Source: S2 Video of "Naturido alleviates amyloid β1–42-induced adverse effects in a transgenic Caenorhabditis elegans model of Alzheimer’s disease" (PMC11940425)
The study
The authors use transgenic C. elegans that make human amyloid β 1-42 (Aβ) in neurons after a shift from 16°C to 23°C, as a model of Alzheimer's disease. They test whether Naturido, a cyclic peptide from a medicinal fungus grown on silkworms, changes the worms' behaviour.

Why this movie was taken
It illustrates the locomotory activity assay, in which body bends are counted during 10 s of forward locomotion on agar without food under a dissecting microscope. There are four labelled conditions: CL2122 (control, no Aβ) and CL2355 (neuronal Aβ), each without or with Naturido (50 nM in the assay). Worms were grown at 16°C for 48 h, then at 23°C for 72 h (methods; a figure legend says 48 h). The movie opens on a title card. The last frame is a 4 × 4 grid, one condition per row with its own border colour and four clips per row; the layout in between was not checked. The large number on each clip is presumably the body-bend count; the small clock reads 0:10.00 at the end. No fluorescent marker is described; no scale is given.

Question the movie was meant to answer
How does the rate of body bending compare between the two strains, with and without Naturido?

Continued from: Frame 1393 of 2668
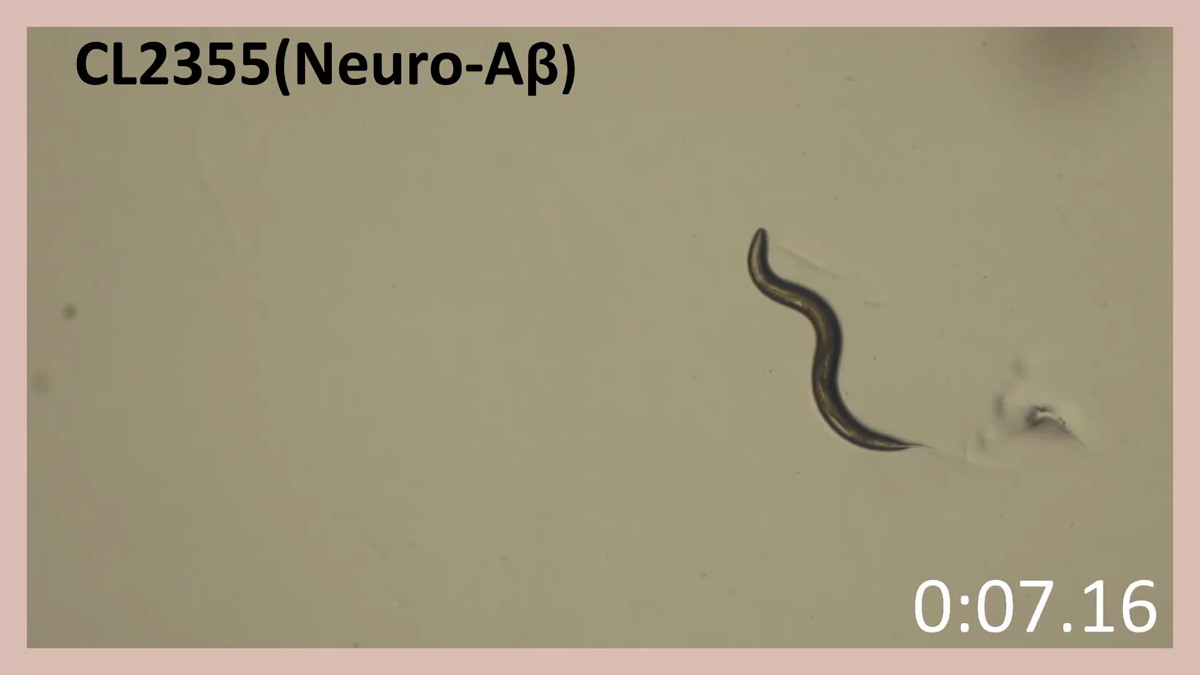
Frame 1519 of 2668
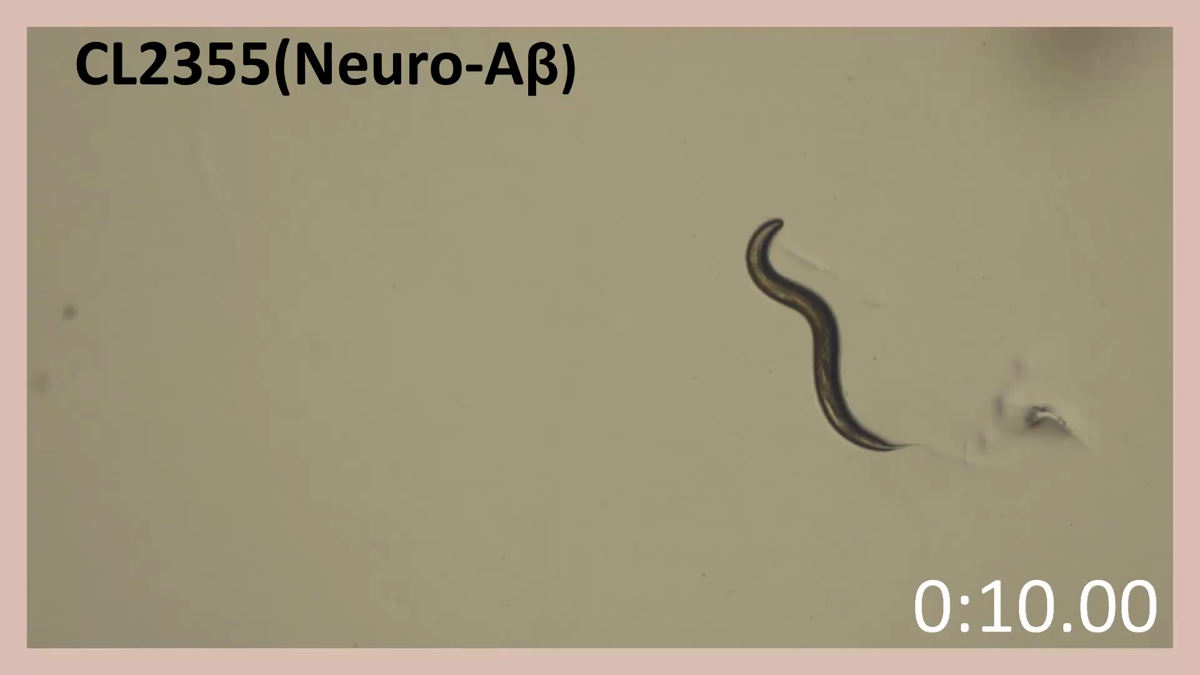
The Aβ-producing worm has nearly stopped crawling, and its head no longer alternates between sides. From 7.16 to 10.00 s the head eases slightly and flexes again, staying on the side it took at about 3.9 s instead of beginning an opposite bend. The trunk bends still drift tailward, the neck bend by only about 0.04 body length, and the tail creeps forward about 0.05. The controls covered more than 0.4 in a similar time.

The head rhythm and the trunk wave have therefore both almost stalled, although head muscles can still adjust the flexion. In other studies several parts of the forward circuit, including mid-body cholinergic motor neurons, can generate rhythm on their own (PMC5780042), so failure of the head alone need not silence the trunk. Weak drive to the forward circuit as a whole is probably the simplest reading. A low-arousal pause or poor health could look the same.

No bend is scored in this interval, so the count stays at 2, far below the controls' 7 and 8. That gap is well beyond the one-bend counting uncertainty, though it comes from a single worm per condition.

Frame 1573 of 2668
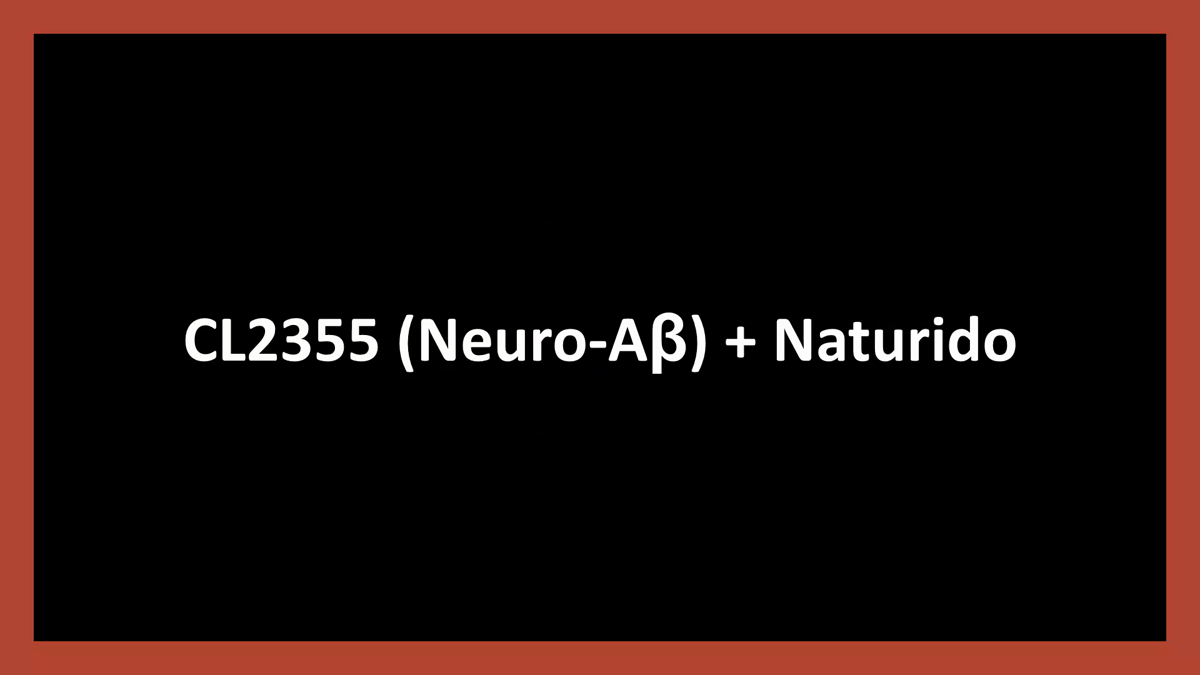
The Aβ-producing worm ends with a score of 2, or 0.2 bends per second, against 0.7 and 0.8 in the controls. Its posture is unchanged and the clock is held at 10.00 s, so the displayed total marks no new movement; it repeats the two head swings made earlier, about one full cycle in 10 s.

The title now names CL2355 with Naturido, but no animal is visible. Because the peptide added at most about one bend in the Aβ-free worm, a score near 7 or 8 here would suggest relief of an Aβ-related deficit more than general stimulation. However, a healthy worm may have little room to speed up, and individual arousal could also differ. Lower Aβ toxicity or better synaptic output could both raise the count, and bending alone cannot separate them.

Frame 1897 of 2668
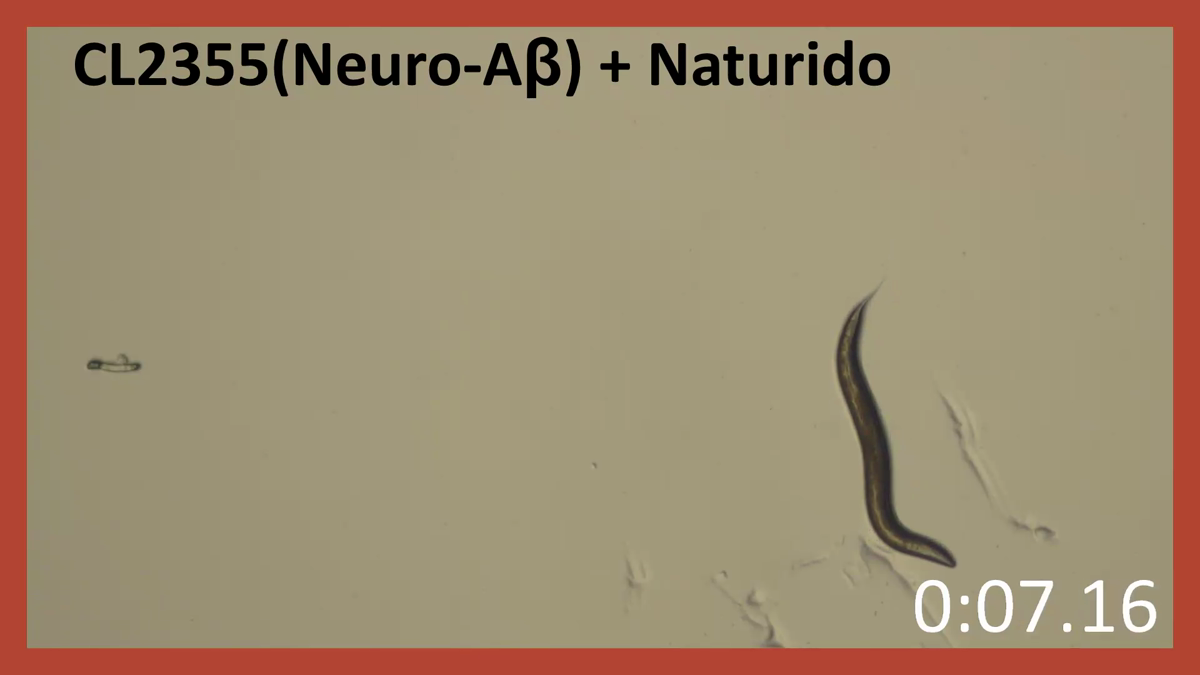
The Naturido-treated Aβ worm first drives its motor circuit at control speed, then slows almost to a stop. Bends 1 to 4 are scored at about 0.6, 1.9, 3.4 and 5.1 s, one every 1.3 to 1.7 s as the head alternates sides. The bend behind the head at 1.16 s is near mid-body by 2.40 s, and the body advances about 0.4 body length in 2.4 s. This worm has therefore already doubled the untreated Aβ worm's final score of 2, showing that an animal of this strain can cycle quickly.

Its forward speed falls from about 0.2 body length per second to about 0.12 by 3.4 s and 0.07 by 4.1 s, just before the head touches scratched agar near 4.3 s. After a brief pick-up around 5.5 s it almost stops from about 6.2 s, with the head held to one side along the scratch and the trunk shallowly curved. Contact therefore cannot have begun the slowing, although resistance or a nose-touch response could have deepened it. Intermittent drive from residual Aβ toxicity could also explain it. Early speed fits rescue by Naturido, but differences in arousal between single worms could produce it too.

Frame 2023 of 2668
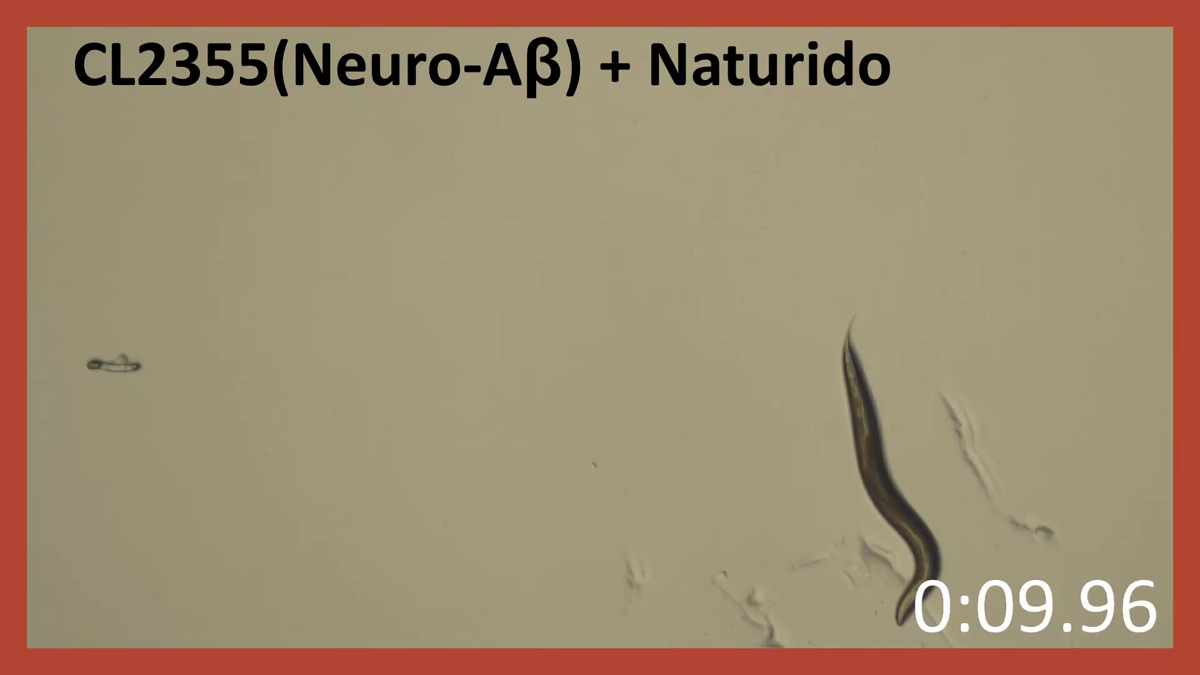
The Naturido-treated Aβ worm resumes forward crawling after its near-stop, so the slowdown was a pause, not a lasting failure of motor output. Its posture barely changes until about 7.8 s. The head then swings to the other side by 8.16 s, and bend 5 is scored at about 8.4 s. The neck bend passes toward mid-body while staying nearly fixed on the agar, and the body advances about 0.12 body length, almost all after 8.60 s. Head activity is therefore recruiting the trunk again, which the untreated Aβ worm hardly managed late in its clip.

No reversal is seen, as a strong nose-touch response would usually produce, so local resistance or intermittent forward drive now seems likelier. About 3.3 s separate bends 4 and 5, twice the earlier interval or more, because the head stayed on one side for more than 3 s. The score stands at 5, between the untreated Aβ worm's 2 and the controls' 7 and 8. That fits partial rescue, but one worm crossing scratched agar cannot establish it.

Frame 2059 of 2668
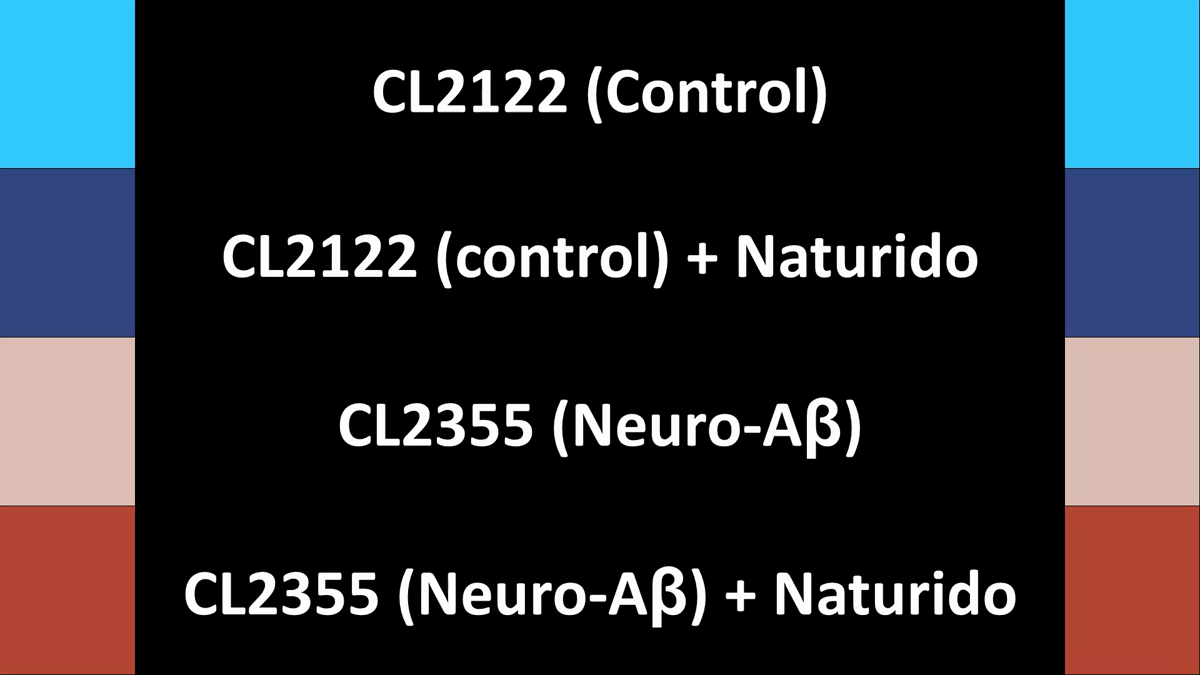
The Naturido-treated Aβ worm ends with a score of 5, or 0.5 bends per second, and its posture does not change in the last 0.04 s. That average hides two states: four bends by about 5.1 s, at control rate, then only one in the remaining 4.9 s. Its neurons and muscles can therefore run a full-speed cycle, and what fell short was sustaining it. Weak forward drive could explain that, and the scratched agar may have added to it after the worm had begun to slow.

The four single-worm scores are now 7 and 8 without Aβ, and 2 and 5 with it. Naturido goes with one extra bend in the control strain but three in the Aβ strain, the pattern expected if it eases an Aβ-related deficit more than it stimulates movement generally. With one worm each, individual arousal could produce the same pattern.

The card now lists all four conditions, so side-by-side clips probably follow. Additional worms would show whether slow bending is consistent in CL2355 and whether treated worms also pause on smooth agar.

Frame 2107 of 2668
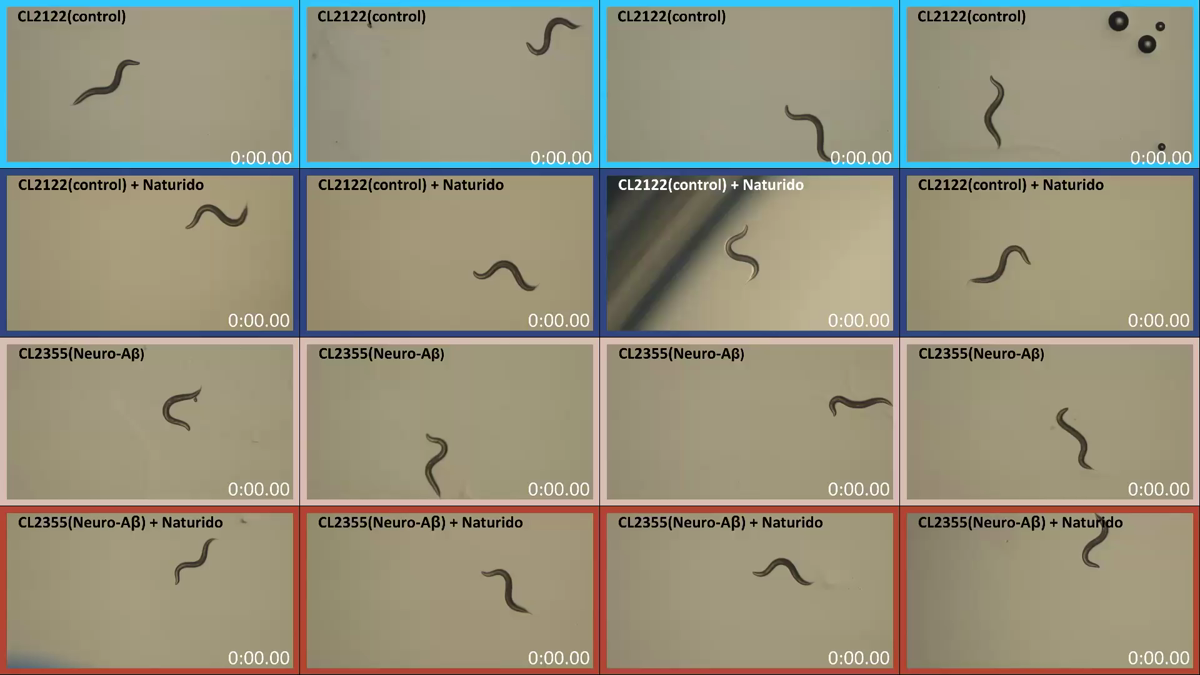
All sixteen worms, four per condition, are at time zero and no bend counts are displayed, so no motor rates can be compared yet. What the postures show is that muscles on opposite sides can shape different body levels in every condition: at least some worms in each row, including untreated Aβ worms, hold opposing bends. Neuronal Aβ has therefore not abolished the basic pattern, as in the slow Aβ worm seen earlier.

The untreated Aβ worms vary most in shape. One holds a single deep C along its trunk, and another is nearly straight behind a hooked head. A C-shape could be a turn or a held flexion, and a straight trunk could reflect weak drive or just a shallow phase of the wave, so neither shows a defect.

If Aβ slows the circuit, these four should score consistently low, and Naturido-treated Aβ worms should score higher without a matching rise in the controls. Some clips may repeat animals already shown, so the sixteen may not all be new evidence.

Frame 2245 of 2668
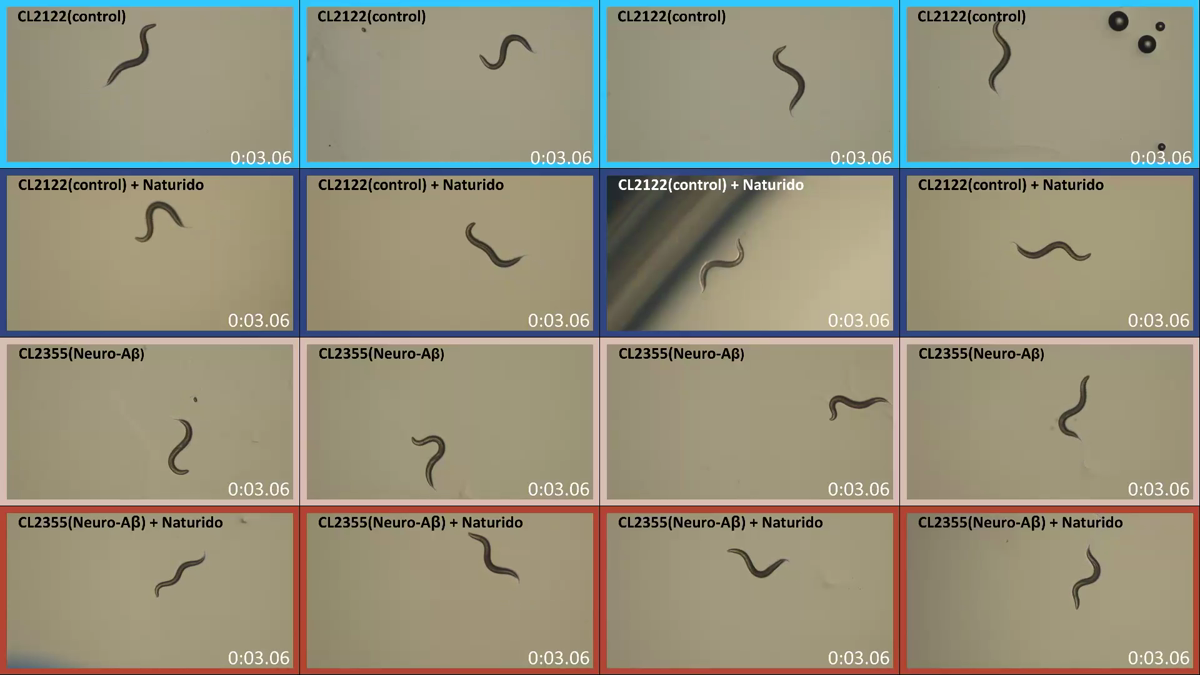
The Aβ-producing worms differ widely in how well head bends recruit the trunk. Over 3 s, two untreated animals crawl about 0.4 and 0.55 body length, while the other two gain only about 0.1 or less. One of these deepens its neck bend with little trunk movement; the other keeps its hooked head and nearly straight trunk throughout, so its posture reflects weak drive or low arousal, not a passing phase of the wave. The C-shaped worm uncurls into an S and crawls away, so its curve was a turn. Neuronal Aβ therefore probably makes sustained forward drive unreliable without disabling it.

The four treated Aβ worms all advance, by roughly 0.3 to 0.45 body length, against about 0.4 to 0.75 in controls. One treated control is displaced partly by a plate shift and cannot be compared. This fits partial rescue, though the two mobile untreated Aβ worms do as well as the treated ones. Distance is not bending rate, and no counts are displayed yet.

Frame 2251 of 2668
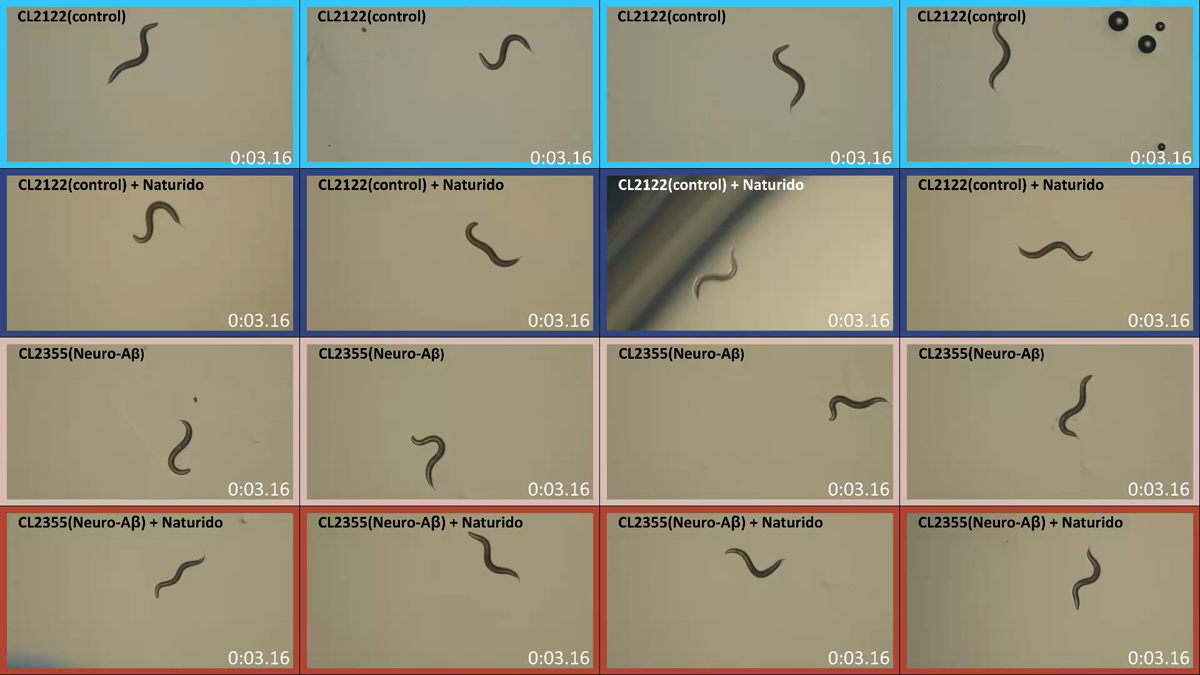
The worms are only 0.10 s further on, about one twenty-fourth of the control cycle of roughly 2.4 s, so their motor circuits have had no time to complete a bend. Several crawling worms shift by only a few hundredths of a body length, about what their earlier speeds predict, and each keeps nearly the same curve. The hooked-head, untreated Aβ worm looks unchanged, but so short an interval cannot tell a lasting loss of forward drive from a brief pause.

The treated control worm beside the plate edge is again displaced most, yet its S-shape barely alters while the edge also moves. This is mainly a shift of the plate rather than a burst of muscle-driven thrust, so it says nothing about stimulation by Naturido. The comparison between conditions therefore stands where it did at 3.06 s.

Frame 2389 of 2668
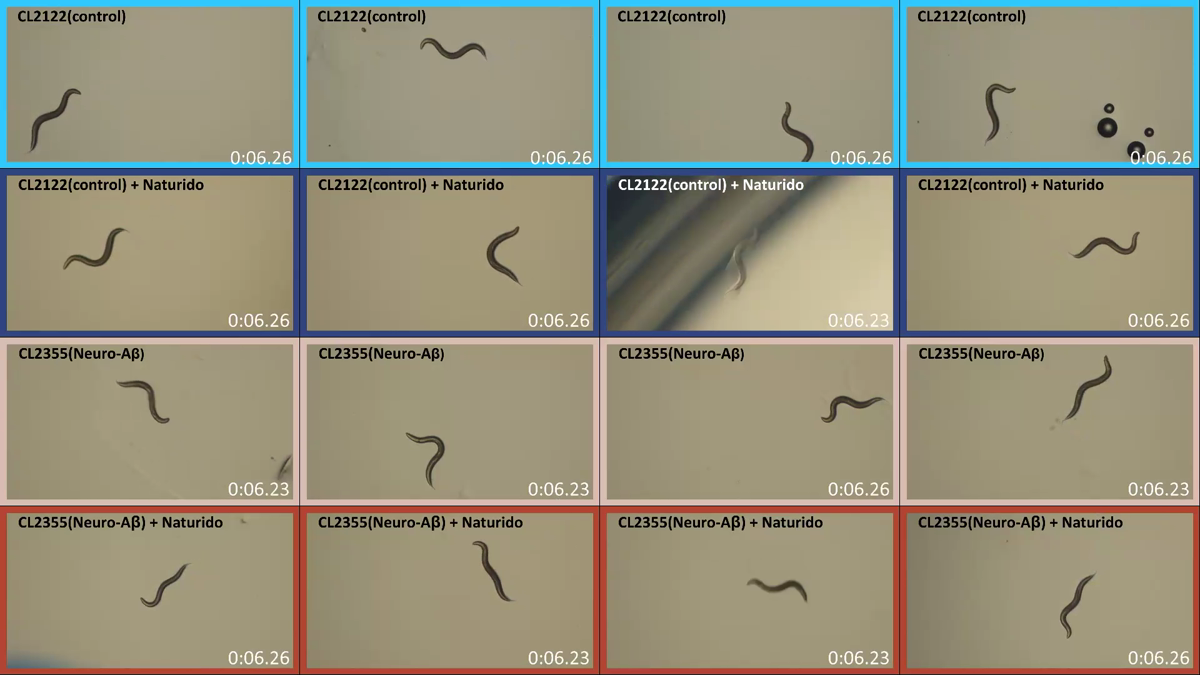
Two of the untreated Aβ worms still show weak trunk drive after 6 s. Each creeps less than 0.1 body length in these 3 s. The hooked-head animal's head swings slowly across to its other side while its trunk bends hardly shift, so it is not motionless, but its weak drive is no brief pause. The other two pass bends along the body, one through a deep turn and the other on a straighter path. This supports neuronal Aβ making forward drive unreliable rather than destroying the circuit, though low arousal or poor health remains possible.

Treated Aβ worms all crawl on. Two in steady view advance roughly 0.3 to 0.4 body length; a third almost halts at about 3 to 4 s and then resumes, sliding about 0.3 along its own track, and it and the fourth are partly carried by plate movements. Controls that can be tracked cover about 0.45 to 0.85, with or without Naturido. One treated control slows while it curls through a C-shaped turn, without reversing, and another leaves focus at the plate edge, so slow spells are not confined to Aβ worms. Naturido goes with fewer stalled Aβ worms, but not control speed: at most partial rescue in so few animals. Bend counts are still needed.

